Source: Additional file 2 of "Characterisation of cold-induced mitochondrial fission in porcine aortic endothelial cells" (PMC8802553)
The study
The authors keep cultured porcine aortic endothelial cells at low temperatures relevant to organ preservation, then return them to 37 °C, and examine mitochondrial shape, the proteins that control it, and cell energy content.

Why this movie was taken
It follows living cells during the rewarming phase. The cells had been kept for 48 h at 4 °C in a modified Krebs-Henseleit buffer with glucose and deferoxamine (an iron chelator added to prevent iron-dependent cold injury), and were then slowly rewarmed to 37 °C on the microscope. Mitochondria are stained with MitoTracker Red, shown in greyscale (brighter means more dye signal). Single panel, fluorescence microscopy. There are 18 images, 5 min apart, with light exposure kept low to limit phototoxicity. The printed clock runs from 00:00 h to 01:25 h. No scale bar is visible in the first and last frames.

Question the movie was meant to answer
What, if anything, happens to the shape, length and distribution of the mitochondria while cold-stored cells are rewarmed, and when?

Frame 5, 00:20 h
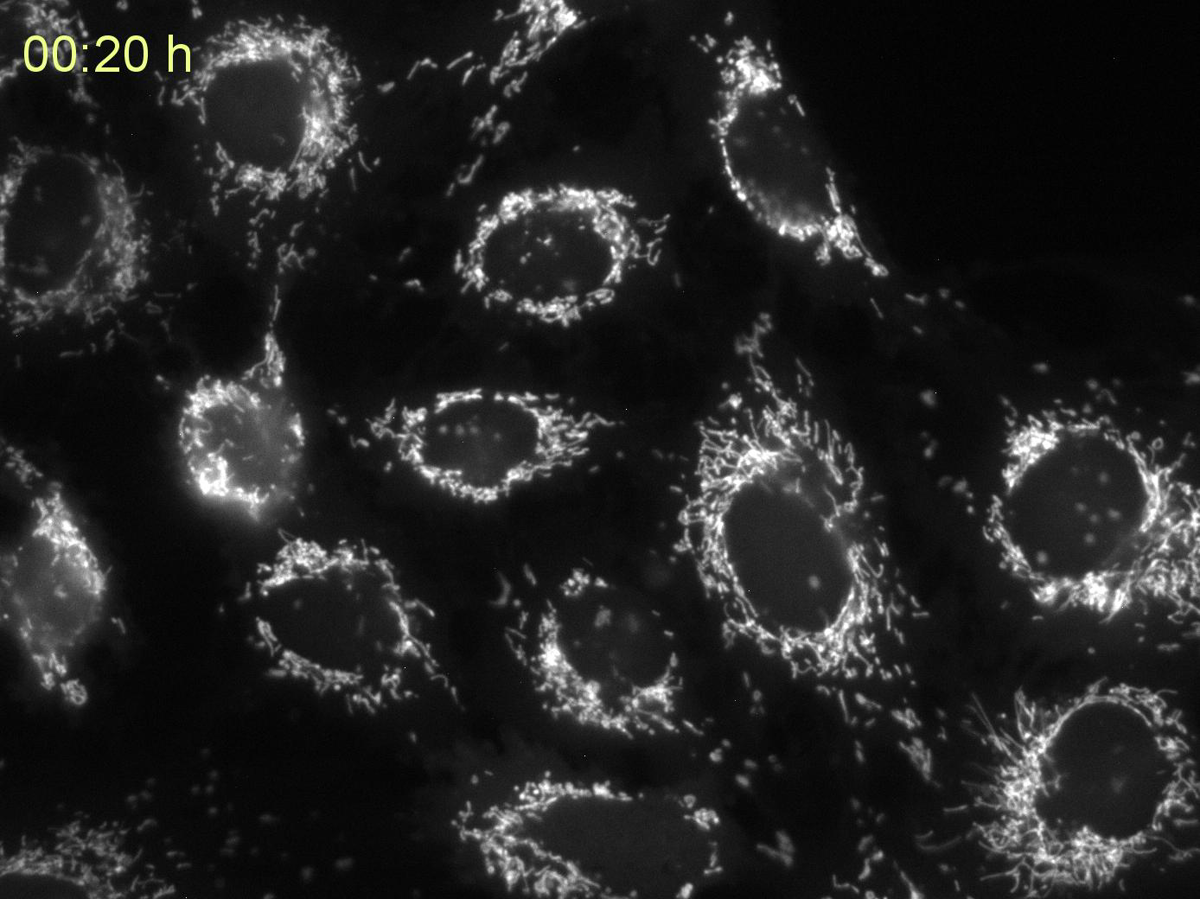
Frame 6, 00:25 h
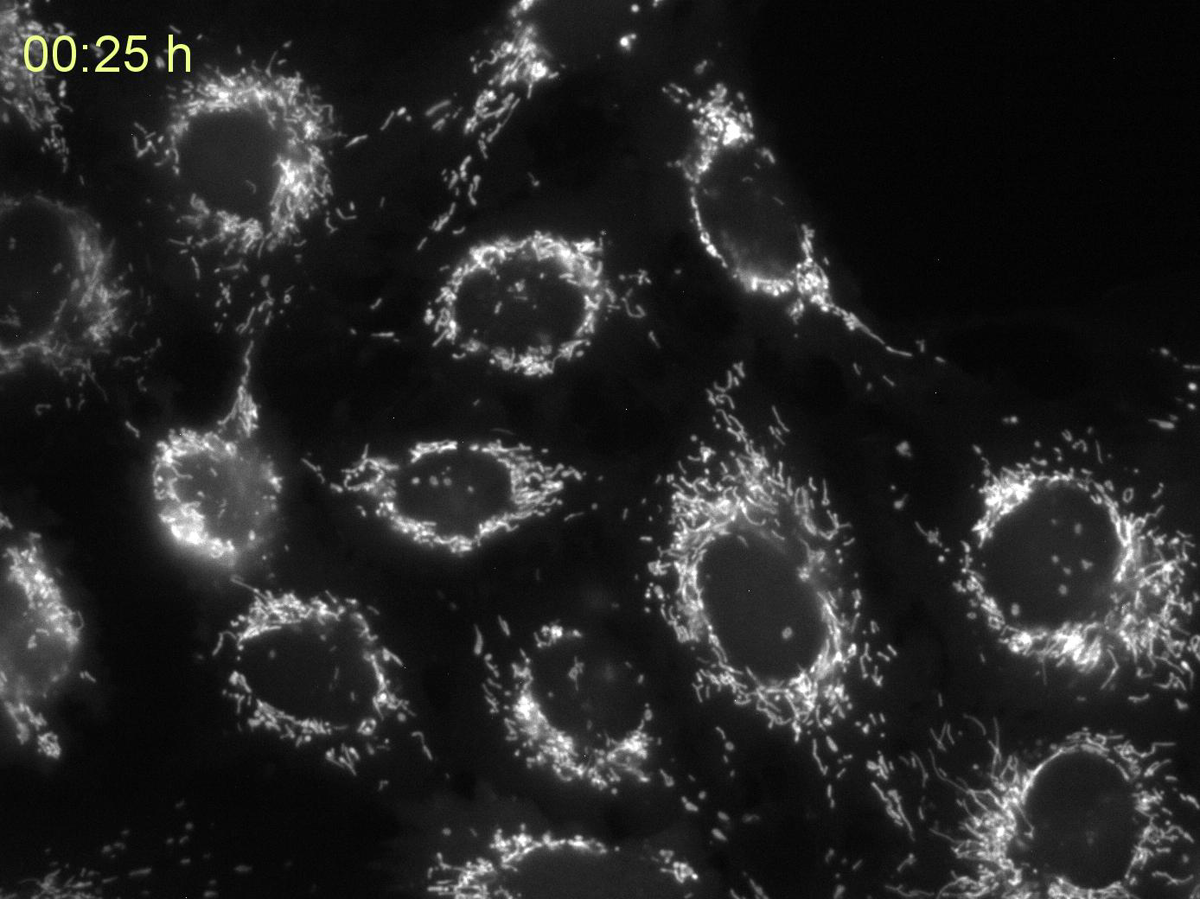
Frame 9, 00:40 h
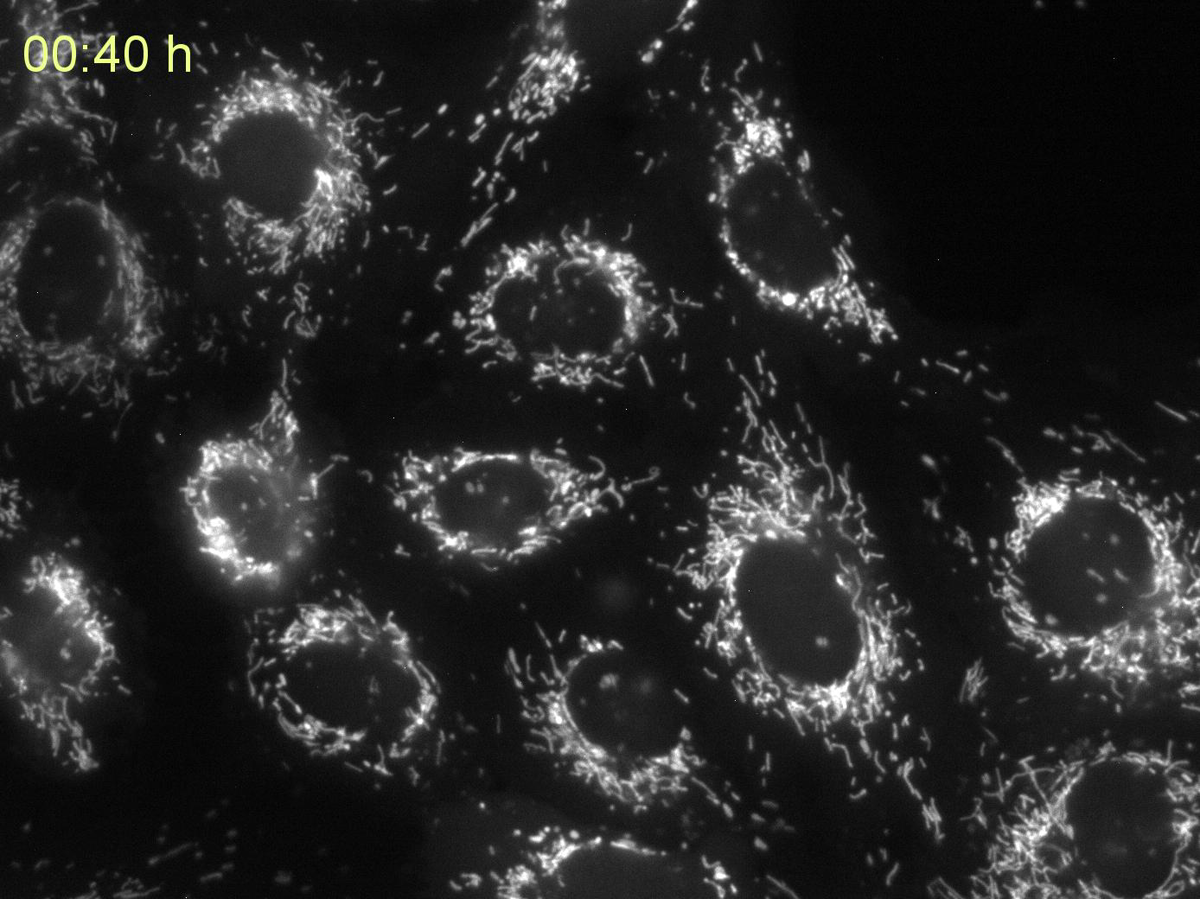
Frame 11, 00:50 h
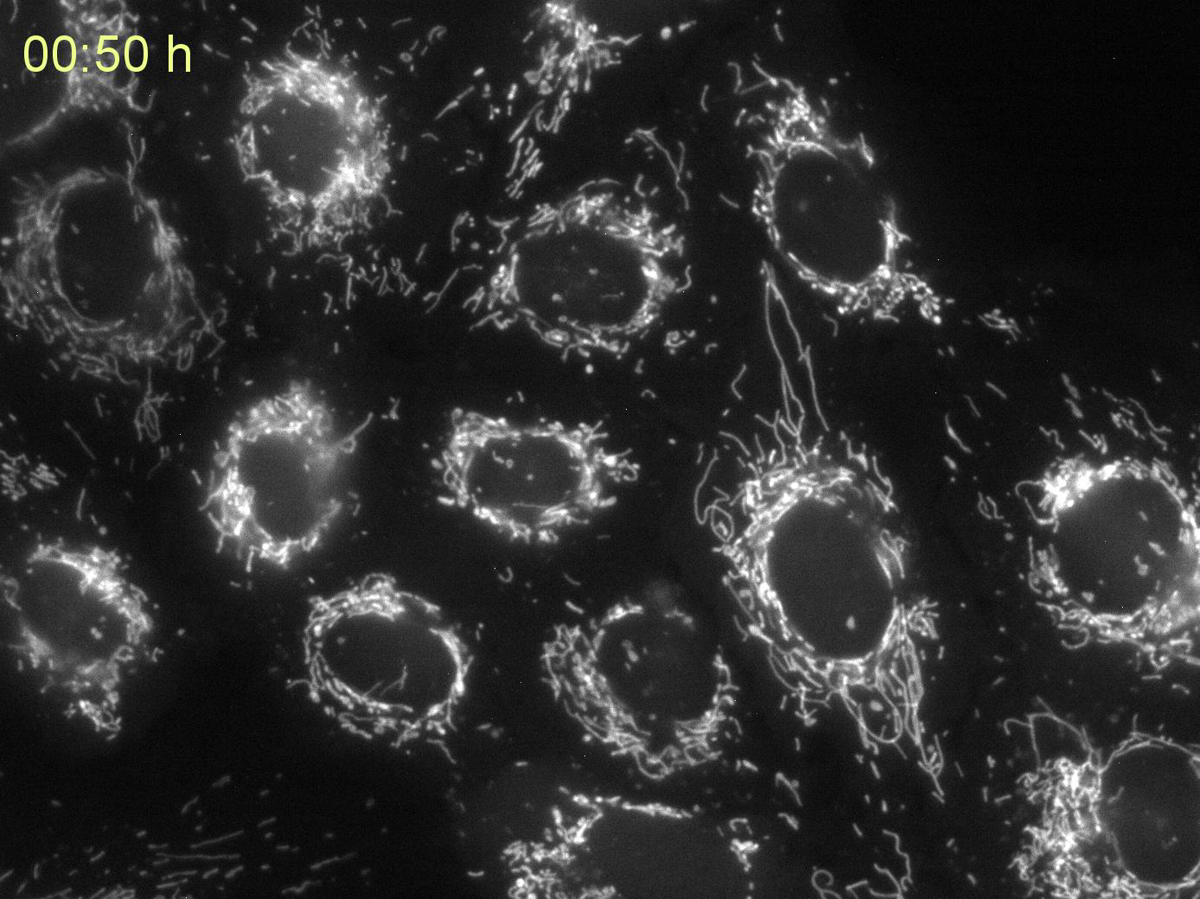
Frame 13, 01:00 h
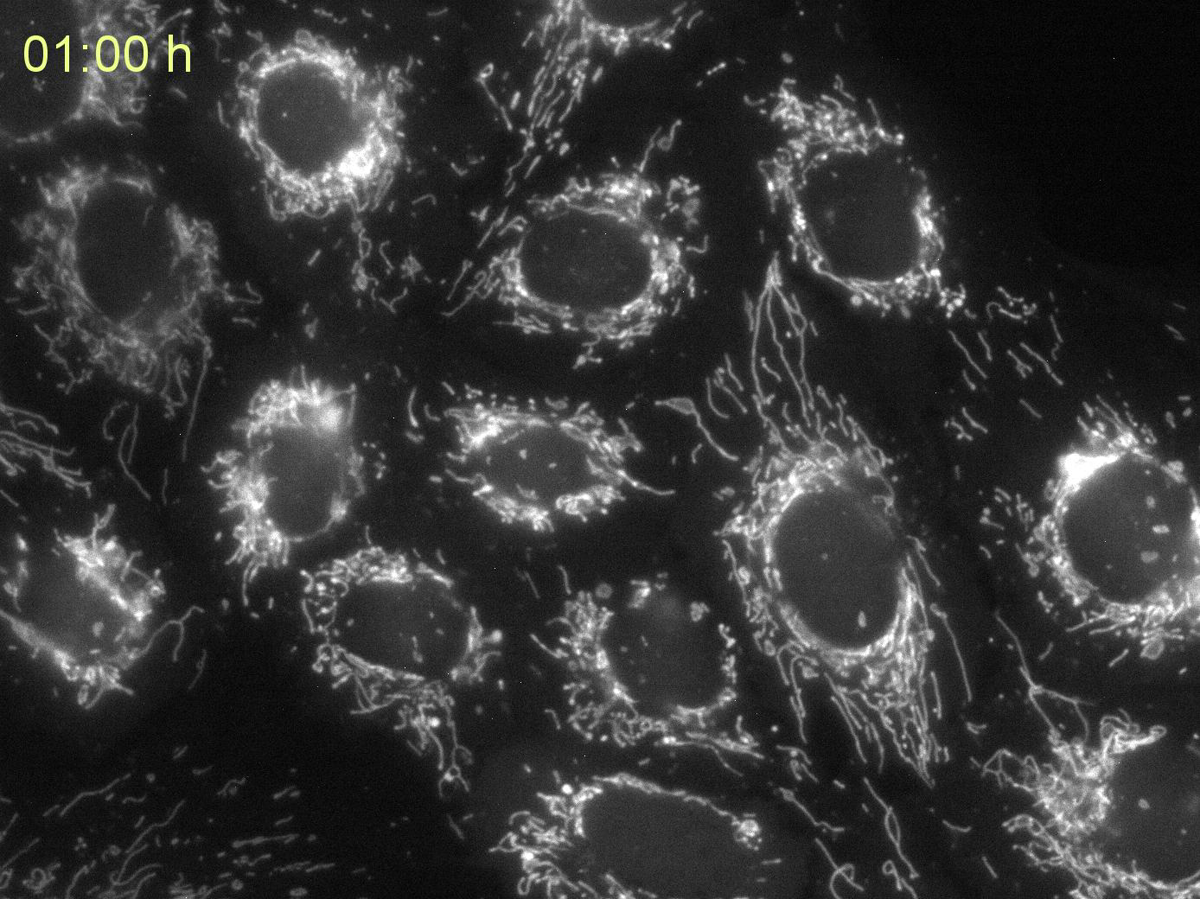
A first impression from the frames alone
Lengthening comes as a late, abrupt, cell-specific step rather than a gradual change during rewarming. Seen: separate short rods fill the upper process at 40 min; a few long threads appear at 45 min and near full-length threads at 50 min, while the spindle cell beside it stays mostly short. The rods were already resolved at 40 min, so focus alone does not explain this. Established: length reflects the balance of mitofusin/OPA1 fusion and Drp1 fission. Inference: fusion may switch on past a temperature, ATP or OPA1-processing threshold, and the threshold may differ between cells. Alternatives are end-to-end alignment and motor-driven stretching along newly regrown microtubules.

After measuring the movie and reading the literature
Mitochondria lengthen late in most rewarmed cells
When cold-stored blood-vessel cells are rewarmed, their short mitochondria stay short for about 40 minutes and then lengthen in at least five to eight of eleven tracked cells, so the striking change in one large cell is not a switch peculiar to that cell.

Three things this movie cannot test come first: the temperature at each frame, whether mitochondrial contents mix, and whether the timing repeats, since there is no second rewarming movie.

The first reader saw short rods become long threads in one large cell at 40-55 min and read it as a late, abrupt, cell-specific switch. The conversion is there. The longest resolved mitochondrion in that cell's upper process grows from 43 px at 40 min to 92 at 50 and 132 at 55.

"Late" holds. Over eleven tracked cells, long mitochondria stay rare for about 40 min and then rise, with a midpoint of 46 min (40-52 when whole cells are resampled). Later frames are sharper than early ones, which inflates the rise, but with sharpness equalised the midpoint is 46 or 50 min, depending on threshold.

"Cell-specific" is not supported. Eight of eleven cells rise in every late frame compared with every early frame, and five or seven of eleven after sharpness matching. Leaving out the large cell moves the midpoint only to 45.5 min. The spindle cell used for comparison does stay short under all settings. But cells in the cooling movie already differ widely at the start of cooling (0.02 to 0.26), and one of them shows that single-cell values are rough.

"Abrupt" is undecided. The pooled curve fits a sigmoid better than a step or a line, but its width falls from about 29 to 15 min once focus is matched, and a near-step is within the resampled range. Fast steps within single cells are not excluded.

The cause is inferred. In other preparations the authors show that microtubules vanish at 4 C, return within an hour of rewarming, and that nocodazole leaves mitochondria shorter. Their follow-up in the same cells finds hardly any re-fusion at 10-15 C and longer mitochondria from 21 C. A slowly warming stage passing such a temperature is enough to give a delay. In the process, resolved length also rises by about 45% and reaches outward, as expected if mitochondria are delivered as well as joined. An OPA1-processing switch is disfavoured, since OPA1 cleavage does not recover. A bulk ATP threshold is disfavoured, since lengthening starts at 21 C without more ATP. Falling Drp1 and Mff phosphorylation on rewarming leaves a fission contribution open.

The paper reports re-fusion after one hour and a mixture of cell classes, and uses the movie only for reversibility. What is left is an approximate midpoint and unequal lengthening in one field. I score it as a known recovery, watched in time.

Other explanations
1. Cell-specific threshold: about 15%. For: spindle stays low under all five settings, and local crowding does not explain it. Against: 5-8 of 11 cells rise, and cells in the cooling movie already range 0.02-0.26 at time 0. One field, so a difference in threshold cannot be told from a difference in plateau.
2. ATP threshold: about 10%. In the follow-up paper longer mitochondria appear at 21 C while ATP is no higher than at 4 C. ATP does recover within 1 h at 37 C. Local ATP or GTP was not measured.
3. OPA1-processing threshold: about 5%. Short-form ratio is the same after rewarming (about 0.84 to 0.85) although mitochondria re-lengthen; population blot.
4. Relief of fission, e.g. Drp1 phosphorylation falling on rewarming: about 10%, not excluded. Fig. 6B-D shows S616, S637 and Mff phosphorylation all falling after 48/1 h, with opposite expected effects for the two Drp1 sites; the authors find little Drp1 on mitochondria in the cold. Mfn1/2 levels show no clear change on the blots.
5. Stretching or tubulation along microtubules as main cause: about 15%. Total length rises and piece number in the process barely falls, which fits it; brightness (83 to 85) and width proxy (3.25 to 3.11) change little, which does not, but display scaling makes these weak.
6. End-to-end alignment below resolution: about 10%. Threads persist from frame 11 to 18, but mixing is untested.
7. Focus alone: about 5%; contributes to the raw size of the rise.
These overlap with one another and with the main account, so they do not sum to one.

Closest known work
PMC8802553 (source, opened): same cells and movie, re-fusion within 1 h, nocodazole test; no onset time. Nearest independent report: PMC11235264 (opened: abstract, methods passages, results and discussion; figures not viewed), same group, same cells, 48 h at 4 C, then fixed temperatures. Same: re-fusion complete at 37 C by 1 h or more, hardly any at 10-15 C, starting at 21 C; microtubules and motility offered as causes. Differs: end points at 1 and 2 h, not a time course. Left as new: only the approximate midpoint of 45-50 min under an unlogged warming ramp, and unequal lengthening among cells of one field. PMC5686174 (opened, passages): cooling and rewarming of HEK293 and hamster kidney cells, different cells, no timing in passages read. PMC4801864 and PMC7478960: abstracts only, leads on microtubule dependence and tubulation.

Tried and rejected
My first count of eight clear rises was narrowed: 8 of 11 raw by frame separation, 6 of 11 by resampled pieces, 5 or 7 of 11 after sharpness matching. My first claim that the change is not abrupt was withdrawn as unproven: near-step widths lie inside the resampled range. Whole-field length agrees but its mask shrinks as haze grows. A fixed blur was a poor focus control because it merged threads; replaced by per-frame matching. Crowding as cause of low spindle values: not supported (sparse zones .04 to .07). The measure reads low for one visibly long-mitochondria cell in the cooling movie (0.02 at time 0, rising to 0.17 by frame 9 while its neighbours fell), so single-cell values are rough. 'Upper-left' does not rise clearly raw but does with one matched setting (.01 to .11), so its status is open. Field shifts up to 97 px were handled by nucleus tracking; saturation stays near 0.1%.

